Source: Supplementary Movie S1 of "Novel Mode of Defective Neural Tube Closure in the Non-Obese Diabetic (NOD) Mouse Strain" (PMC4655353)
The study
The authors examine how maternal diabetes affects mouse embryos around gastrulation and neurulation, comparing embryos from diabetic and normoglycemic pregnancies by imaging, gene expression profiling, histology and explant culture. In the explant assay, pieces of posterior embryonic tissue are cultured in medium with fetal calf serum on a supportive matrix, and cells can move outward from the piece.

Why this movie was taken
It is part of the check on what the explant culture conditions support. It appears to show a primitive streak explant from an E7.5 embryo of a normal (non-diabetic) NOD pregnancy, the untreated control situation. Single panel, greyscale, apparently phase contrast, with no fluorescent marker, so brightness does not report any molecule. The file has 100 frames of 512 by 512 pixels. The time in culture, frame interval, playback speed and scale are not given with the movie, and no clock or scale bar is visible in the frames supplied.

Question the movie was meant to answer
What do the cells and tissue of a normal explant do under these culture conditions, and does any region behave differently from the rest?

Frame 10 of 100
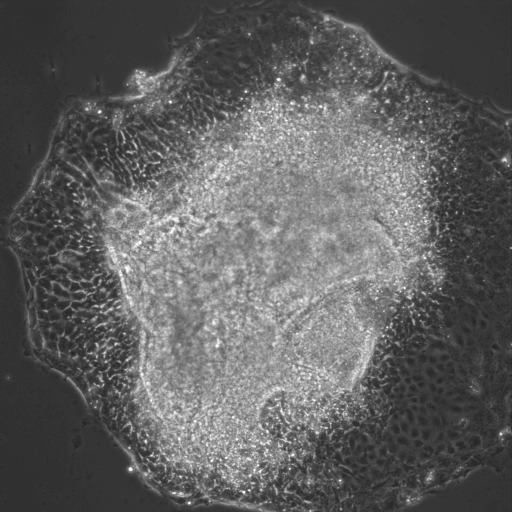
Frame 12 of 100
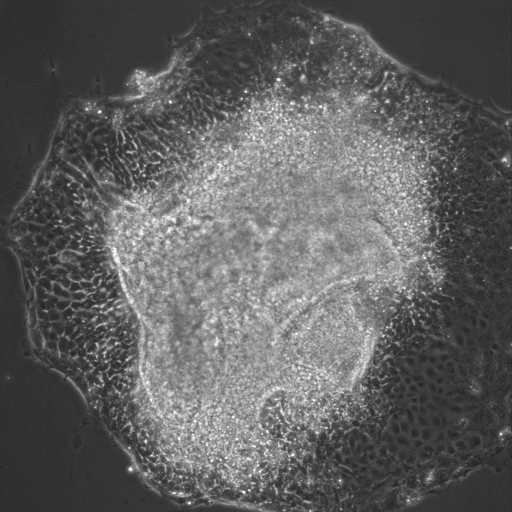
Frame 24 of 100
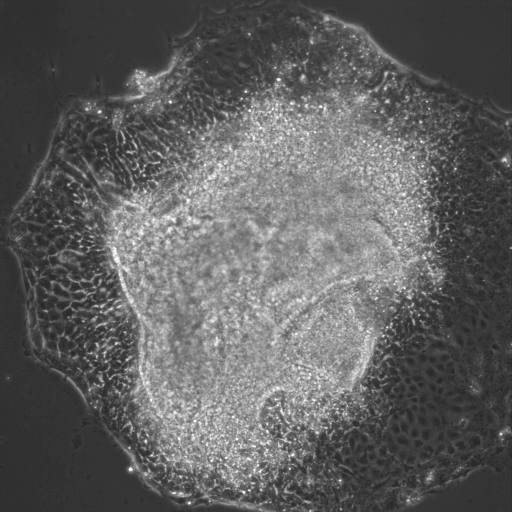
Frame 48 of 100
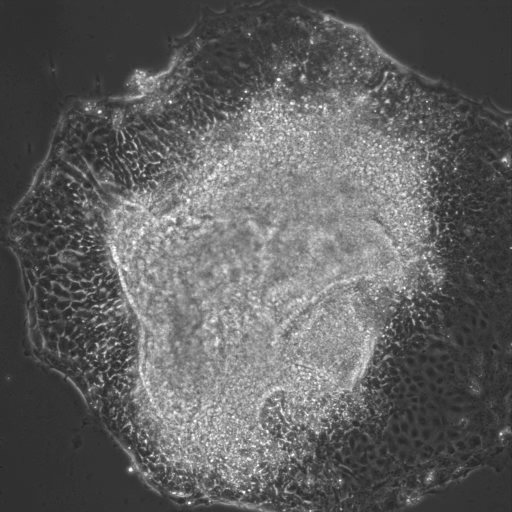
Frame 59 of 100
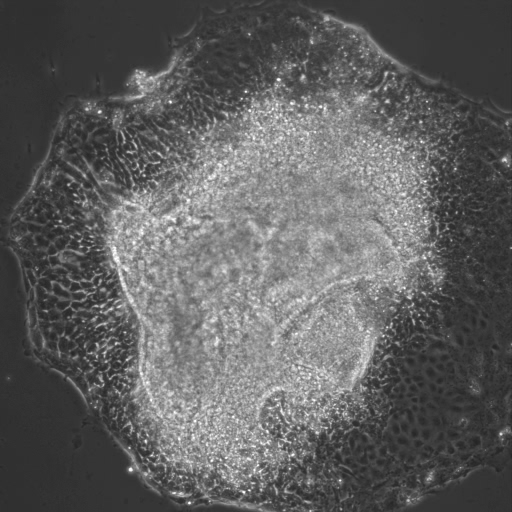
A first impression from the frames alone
Each beat starts beside the border as a small slip away from the corner, before the strong pull toward it. Seen: at frames 10, 22, 45, 56, 79 and 91, tissue along the border shifts slightly while the corner still keeps its resting outline. About a frame later the core converges on the corner. The direction of movement therefore reverses within a beat, and the first site to move is not the site of strongest shortening. Inference: a pacemaker near the border may activate early and weakly, with excitation then spreading to a stronger domain at the corner. This would be an early separation of pacing tissue from working tissue. Movement alone cannot distinguish an electrical delay from a mechanical one.

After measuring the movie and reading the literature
Each beat starts weakly away from the corner
In one beating piece of cultured early mouse embryo tissue, all eight recorded beats began with a small shortening low beside one edge that briefly dragged tissue away from the corner, about a frame before a much stronger pull toward it.

What cannot be tested comes first. There is one movie, one explant, and no voltage, calcium or marker. The cause of the early motion is therefore inference.

The explant contains a beating patch: eight beats at a steady 11.49 frames. Because the period is not a whole number, successive beats are caught at alternating moments.

The observation holds in 8 of 8 beats. About a frame before the strong pull, tissue beside the left border moves 0.5-0.7 pixel away from the corner. In four beats the corner is still at that moment; in the other four the sample falls later, and the corner is already being drawn toward the border. Control regions stay within 0.06 pixel. The border then reverses and travels toward the corner.

The slip comes with a reversed pattern of length change. In 8 of 8 beats, the lower border shortens by 0.40-0.58 pixel while the corner-side tissue lengthens by 0.13-0.49 pixel; rest-frame scatter is at most 0.04. In the four beats sampled earlier, lower shortening has already begun. In the four sampled just later, the corner side has switched to strong shortening. Averaged maps show the shortening centre moving up the border, and becoming about ten times stronger near the corner.

A weak early site, followed by stronger tissue near the corner, is the best reading (85%). One result counts against its simplest form: such a site should pull tissue below it upward, and no beat shows that, even though a model with firm anchoring still predicts a small return. A corner that lengthens first would explain this, but would push the corner the other way and start the motion near it; neither is seen. A single corner contraction gives the wrong sign. Slow drift and the seven-frame compression rhythm do not match the event.

That excitation also begins at the early site is likely but untested (55-60%): in stem-cell heart sheets, mechanical and electrical order can differ. A distinct pacemaker tissue is possible and unidentified (15-20%).

The paper reports rhythmic beating in 7 of 14 outgrowths and circles one area in Fig. 5a, with no order or direction. Beats starting at foci in the early mouse heart and early shortening that stretches neighbours are known. What is left as new is this order in one primitive streak explant. Calcium or voltage imaging, with a cut between the two sites, would decide it.

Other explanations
1. Excitation is simultaneous or starts elsewhere, and the border merely has a shorter delay to contraction. FOR: PMC7511828 found mechanical order not following electrical order. AGAINST: shortening centre migrates smoothly and identically; not excluding. About 30%, untested.
2. Corner tissue relaxes or lengthens first and pushes the border down. FOR: the missing upward return below y400, the lengthening of corner-side tissue, and part of the -1.1 profile fit this. AGAINST: the model then requires the corner at y about 215 to move the other way, which it does not (+0.04 to +0.10 px at -1.1), and motion at -1.6 is greatest at y335, not near the corner. About 8%.
3. Passive recoil from one corner contraction. AGAINST: gives the wrong sign and the corner is still at -1.1. About 2%.
4. Slow lengthening between beats. FOR: a diffuse 0.2 px drift exists, and beat 7 shows drift in the lower tissue. AGAINST: different pattern; flat until phase -2.1. About 3%.
5. Compression, blending or focus. FOR: background jumps every 7 frames. AGAINST: does not match the 11.49-frame beat; controls still; blending a later frame would give the opposite sign. About 2%. Vertical tissue motion could bias strain size.

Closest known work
NEAREST OPENED: PMC7511828 (passages). Human stem-cell heart sheets, motion vectors plus electrodes. Same: order of contraction mapped from motion; central tissue suggested to be passively stretched. Differs: monolayers; contraction order did not follow excitation order in spontaneous beats.
PMC5059139 (opened, passages): first beats in the mouse cardiac crescent begin in lateral foci; calcium transients propagate laterally, later caudal to rostral. Same: earliest mouse heart muscle with spreading activation. Differs: intact embryo; no early opposite slip in passages read.
PMC12143780 (opened, passages): early local contraction in frog skeletal muscle sends an extending wave ahead of the contraction wave. Same mechanical principle. Differs: mature skeletal muscle.
PMC10716988 (search abstract only): early shortening then rebound stretch in early-activated ventricle. Differs: patients' hearts.
LEFT AS NEW: this mechanical order, with a weak leader and a strong follower, measured in one primitive streak explant.

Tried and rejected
Single global reference: replaced by each beat's own rest frames, same result. Phase-averaged strain as sole proof of order: replaced by a per-beat test. Slow drift as cause: rejected by phase folding. Compression as cause: rejected by rhythm mismatch. Pixelwise onset map of strain: patchy and threshold-dependent, not relied on. Toy models: chosen parameters, illustrative only; the one-site and two-site versions both miss features: the two-site version gave an upward pull below the site that is not seen, and lost the slip too early at -0.6. Speed in physical units: not given, as scale and frame interval are unknown. Pacemaker identity: not resolvable from motion. Searches (titles and abstracts only) found no precedent in primitive streak explants.

